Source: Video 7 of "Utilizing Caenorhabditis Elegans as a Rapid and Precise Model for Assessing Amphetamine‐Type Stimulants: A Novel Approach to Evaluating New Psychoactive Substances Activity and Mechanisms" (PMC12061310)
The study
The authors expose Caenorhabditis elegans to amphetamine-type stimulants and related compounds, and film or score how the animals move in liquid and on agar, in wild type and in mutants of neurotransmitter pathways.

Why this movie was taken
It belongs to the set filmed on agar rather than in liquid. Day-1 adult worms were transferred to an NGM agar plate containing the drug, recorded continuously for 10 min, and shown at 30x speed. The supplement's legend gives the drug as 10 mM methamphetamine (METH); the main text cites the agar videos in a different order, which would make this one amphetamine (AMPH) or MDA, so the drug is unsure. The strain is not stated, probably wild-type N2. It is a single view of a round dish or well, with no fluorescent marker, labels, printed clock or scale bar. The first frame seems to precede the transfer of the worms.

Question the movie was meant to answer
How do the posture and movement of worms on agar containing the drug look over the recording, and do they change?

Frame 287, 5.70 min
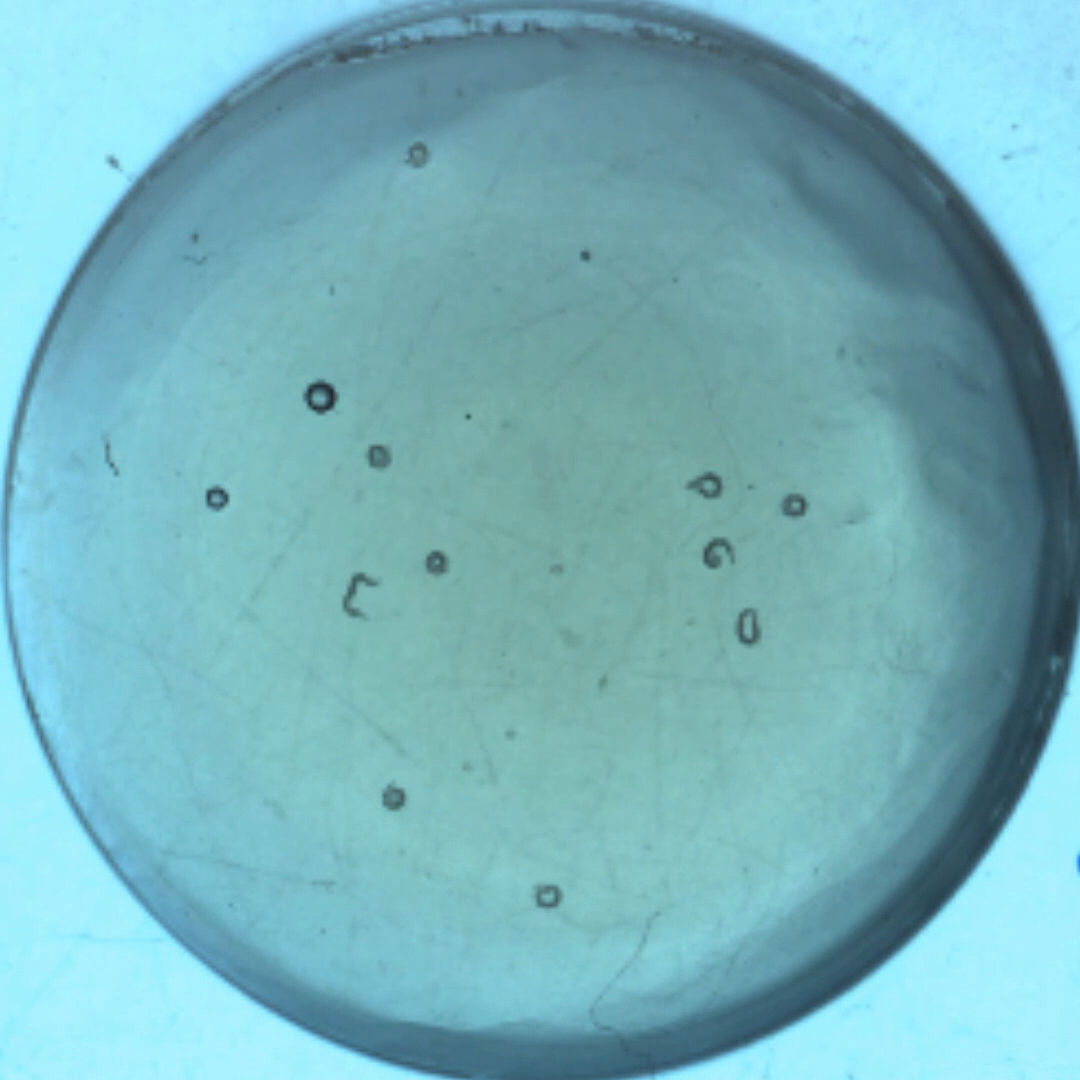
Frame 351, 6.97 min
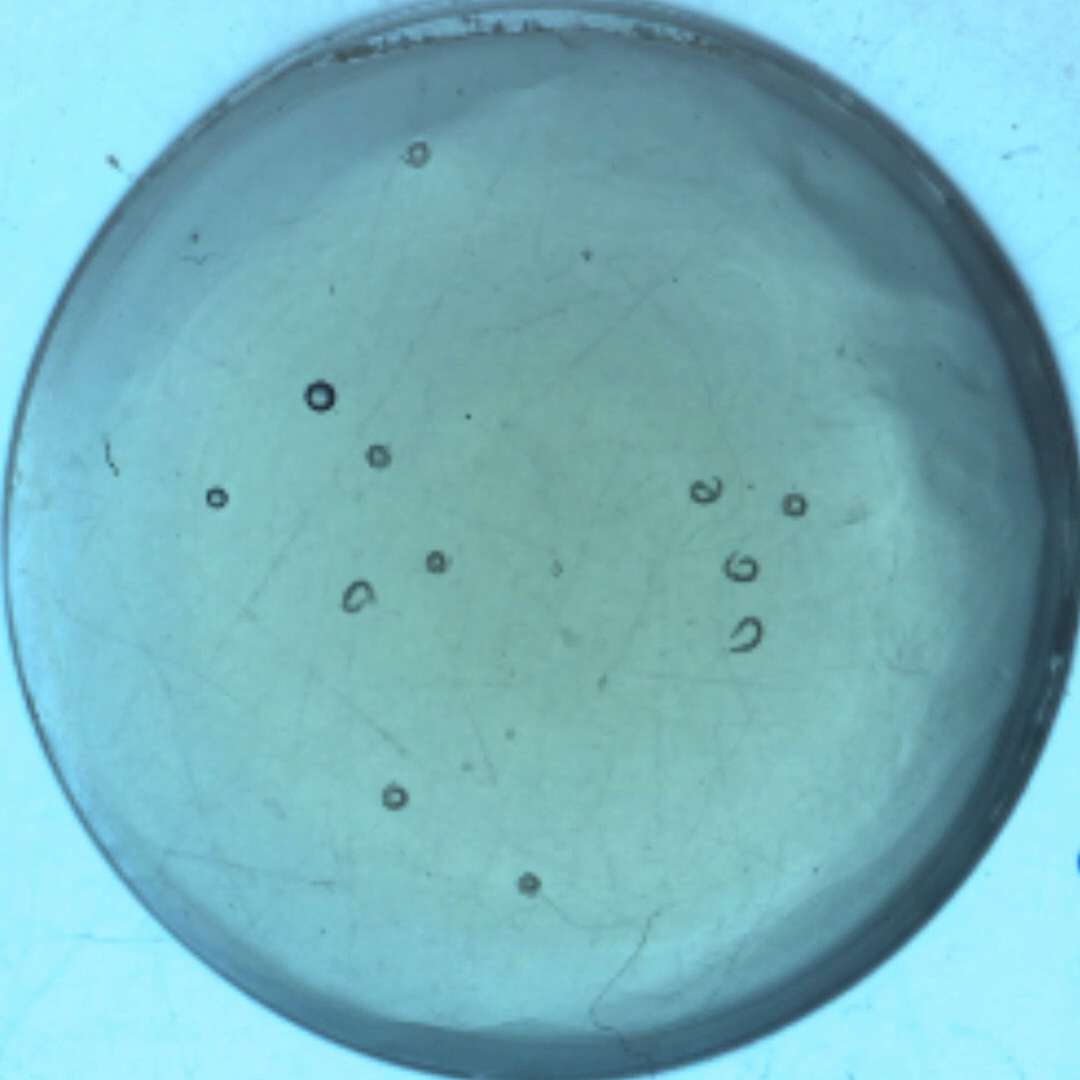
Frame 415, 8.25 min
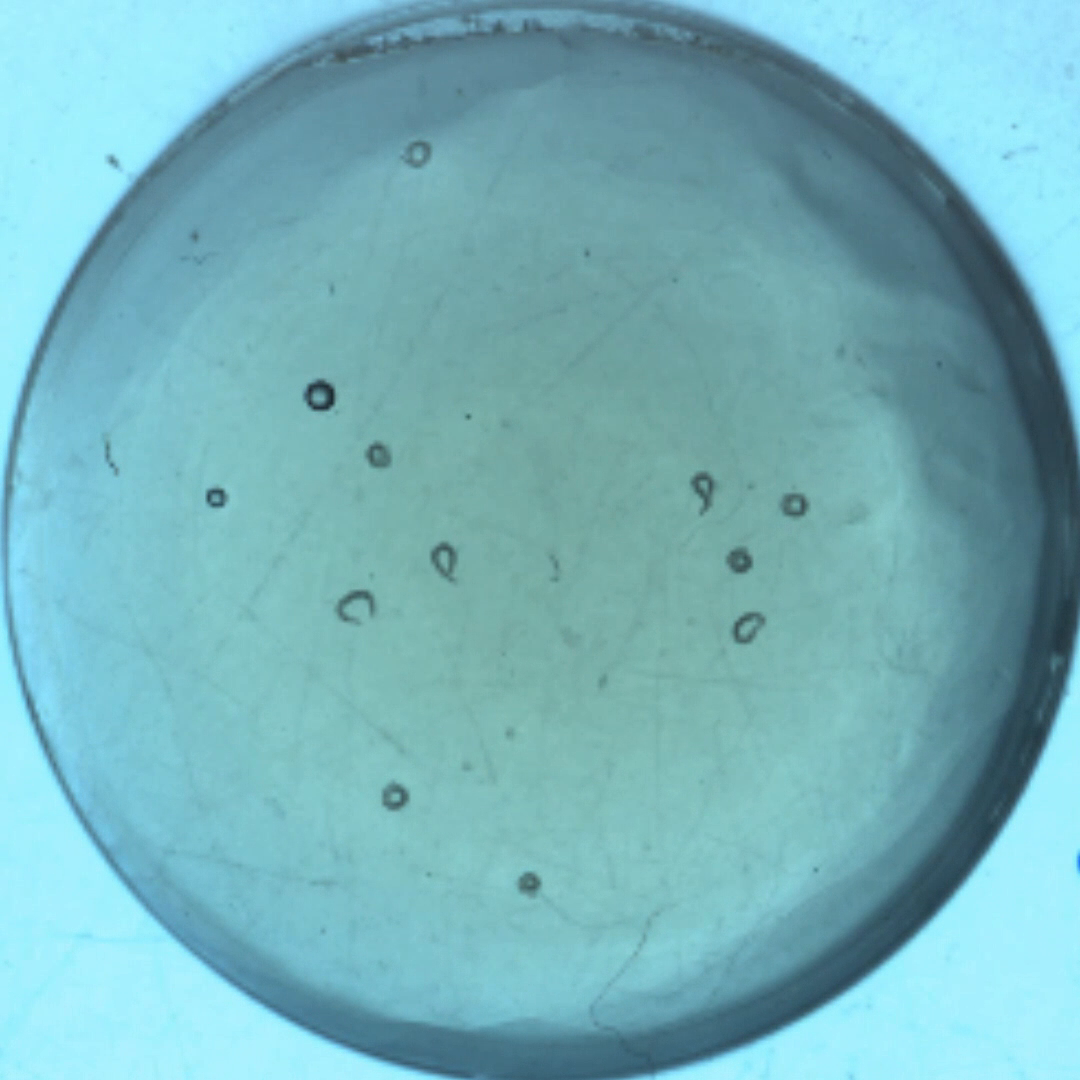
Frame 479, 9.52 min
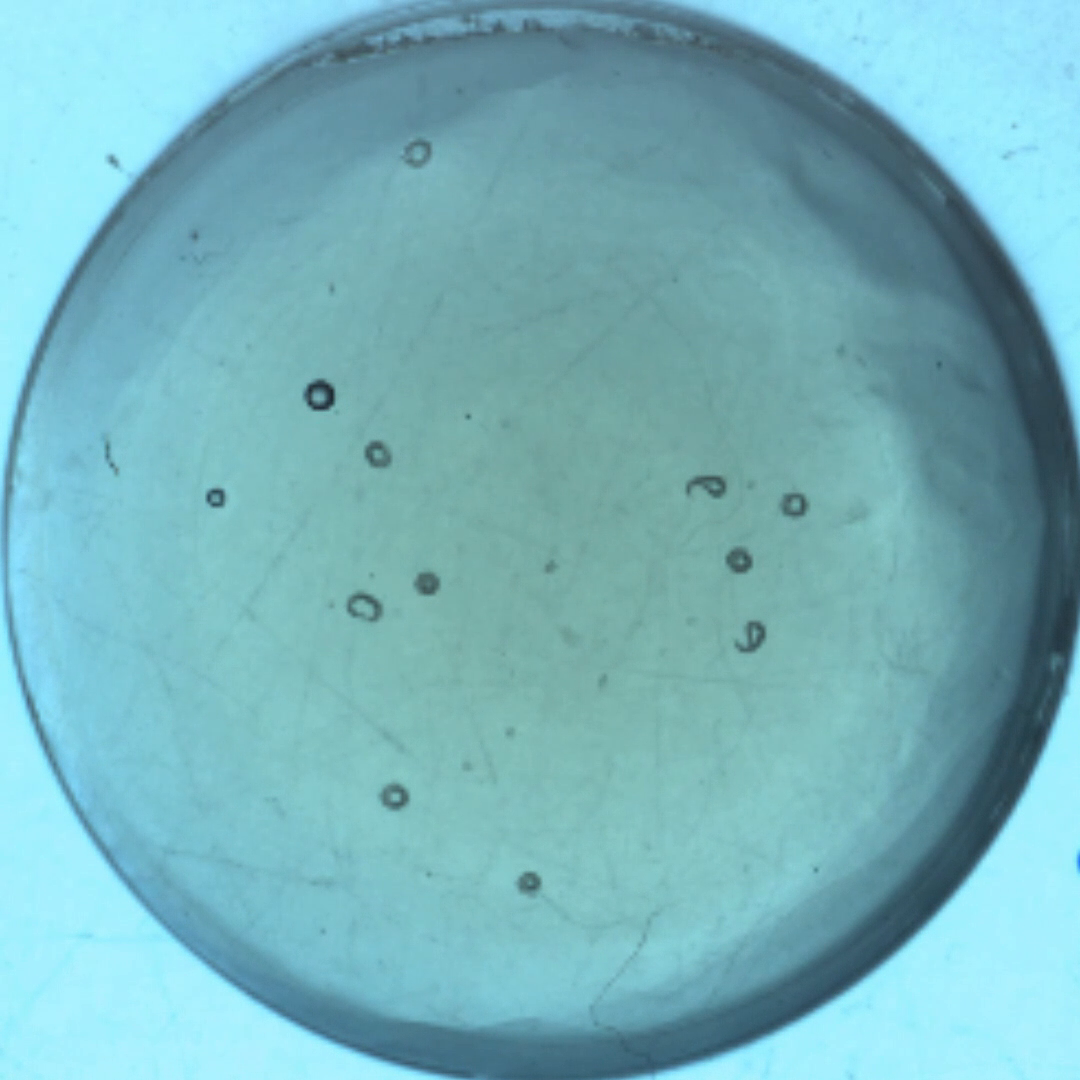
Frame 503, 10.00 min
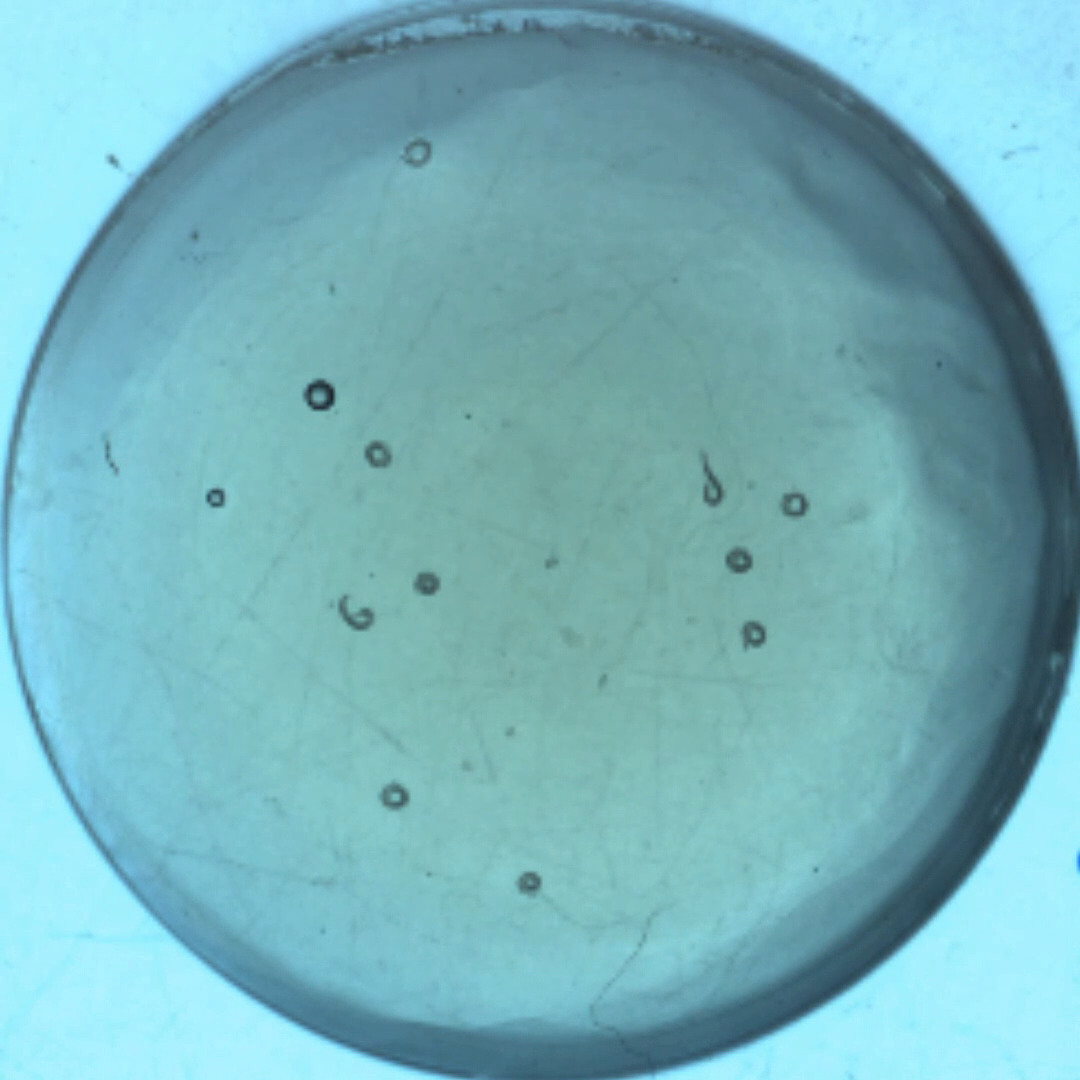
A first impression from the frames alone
A coil held for over two minutes opens within seconds, alternates, then rewinds. Seen: this adult is a compact coil from about 5 min to 7.5 min, opens within about 2 s to an extended S (hook and S at 7.71-7.99 min), flips between loops and S shapes, nearly coils at 8.75, reopens to an S near 9.1 and is a ball again by 9.42 min. Inference: such switching looks like a circuit moving between two stable states, not permanent contracture or steady drug accumulation. No pick is visible at the reopening.

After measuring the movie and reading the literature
One drug-coiled worm springs open, then rewinds
One worm of ten on drug-laced agar lay motionless in a tight coil for about two and a half minutes, sprang open within about three seconds, bent back and forth on the spot for a little under two minutes, and then wound itself up again.

The tests that the proposed mechanism needs (a drug-free agar plate, repeated dwell times, neural recording) cannot be run on these files. The observation stands; the two-state interpretation does not.

Seen, in one animal of ten: the eighth adult wound into a closed ring at 4.9 min and did not visibly move for 157 s. Around frame 378 it slipped open, one frame later it was a hook and by frame 380 an extended S: 27, 32, 54 and 60 px in successive 1.2 s frames. It bent through hooks, loops and S shapes with a period near 4.3 s for about 95 s, then closed slowly and was a compact ball by frame 476. It never got more than 27 px from its start, so it bent on the spot and did not crawl away.

Nothing technical explains it: no splice, dish stable to 0.05 px, flat brightness and focus, no pick. Three neighbours did resume about 8 s earlier, and a fourth twitched shortly before that. Onsets do not cluster above chance (p=0.55), but with few events this is a weak test and a brief tap remains possible.

How general is it? Seven of ten adults held a coil for at least 30 s in the settled film; one coil reopened. In S8, none of six long coils did; in S5, neither of two long rings did, although two animals there opened five short coils that may be ordinary turns. So a long coil reopened in 1 of 15 cases. S6 hardly tests it. The drug in each film is uncertain, because text and legends disagree.

Meaning: this coil was not an irreversible contracture. A bistable circuit is not shown: closing was gradual, active posture was broadly spread, and there was one dwell. Inferred instead is an occasional bout of motor activity during deepening paralysis. Three neighbours move in bouts, which fits; two move almost continuously, and most held coils show no bout, which does not help. Steady drug accumulation is not contradicted.

The source text and supplement legends score first onset of head-straight immobility and recovery after drug removal; I found no coil reopening. The image of Fig S2, the only agar figure, could not be viewed. The nearest opened paper tabulates spontaneous reversion in paralysed dat-1 mutants in water, lasting 4 to 6 s; recovery phases under continued drug are also known. What is left as new is a single longer bout, from a tight coil, on agar: a minor new case of a known kind.

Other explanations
1. Two-state (bistable) circuit, the first reader's idea, about 8 percent. For: abrupt opening, no movement inside the coil. Against: re-coiling took 20 to 25 s; active sizes spread over 31 to 60 px with only a mild peak at 50-55 px; 14 of 15 held coils never switched. The needed test, a dwell-time distribution, cannot be run from one dwell; steady accumulation with a fluctuating threshold predicts the same film. 2. Shared stimulus (vibration, air), about 14 percent. For: W9, W4 and W8 (3 of 9 other adults) resumed at f369-371, about 8 s before this worm, and far-east W10 twitched at f358-364. Against: no dish displacement, brightness or focus change; W1, W2, W5, W6, W10 stayed still at the opening; onsets do not cluster above chance (7 close pairs against shuffled mean 6.96, p=0.55; at most 3 animals in 10 frames, p=0.92). That test had few onsets and no positive control, so it is weak; a tap shorter than the 1.2 s frame interval would be missed. 3. Mechanical release from a water film or self-adhesion, about 5 percent. For: sudden release. Against: bending continued about 95 s. 4. Ordinary turning coil, about 3 percent here: 157 s of stillness is too long, but it is a serious rival for the short S5 coils. 5. Tracking swap, splice or picked worm: excluded.

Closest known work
Nearest, opened: PMC3411251 (Hardaway 2012). dat-1 mutants paralysed in water revert spontaneously to swimming: incidence 0.25, 3.2 events per revertant, mean 5.8 s, first at 145 s. Same: movement bouts inside an ongoing paralysis in 10 min films. Differs: mutants without drug, liquid, no coil, much shorter bouts. Opened in passages: PMC6118317 (2018), drug paralysis followed by one or more recovery phases with drug present; population movement in liquid, no coil posture. Opened: PMC12061310, the source paper. Seen only as search results: PMC7478975 and PMC2834598 (episodic swimming and quiescence without drug), PMC5030097 (coils as turning behaviour). What is left as new: one long, tightly coiled pause on drugged agar followed by a two-minute bout and re-coiling, in one animal.

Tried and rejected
Splice/duplicate test negative. Dish jitter, brightness and focus negative; the same registration does pick up the known dish moves early in the film. Synchrony of onsets not above chance, low power. An apparent reopening of the oval ring in S5 at about f737 was rejected: another worm crawled onto it and the tracks merged. Small threshold crossings of W6 (f428-470) and of one S8 coil (near 31 px, no motion) are measurement noise and were not counted. Not counted as held coils: W5's loop at about 5.7 min, which opened briefly at 5.8 min, and openings of the south-west and an eastern worm before 3.2 min on the supplied sheets, when worms were still being added; these lean towards reopening being less rare than 1 of 7 but are short or disturbed. The object at (284,210) in S8 is a mark on the agar, not a worm. The track at (497,216) in the main movie is a bubble and served as static control.

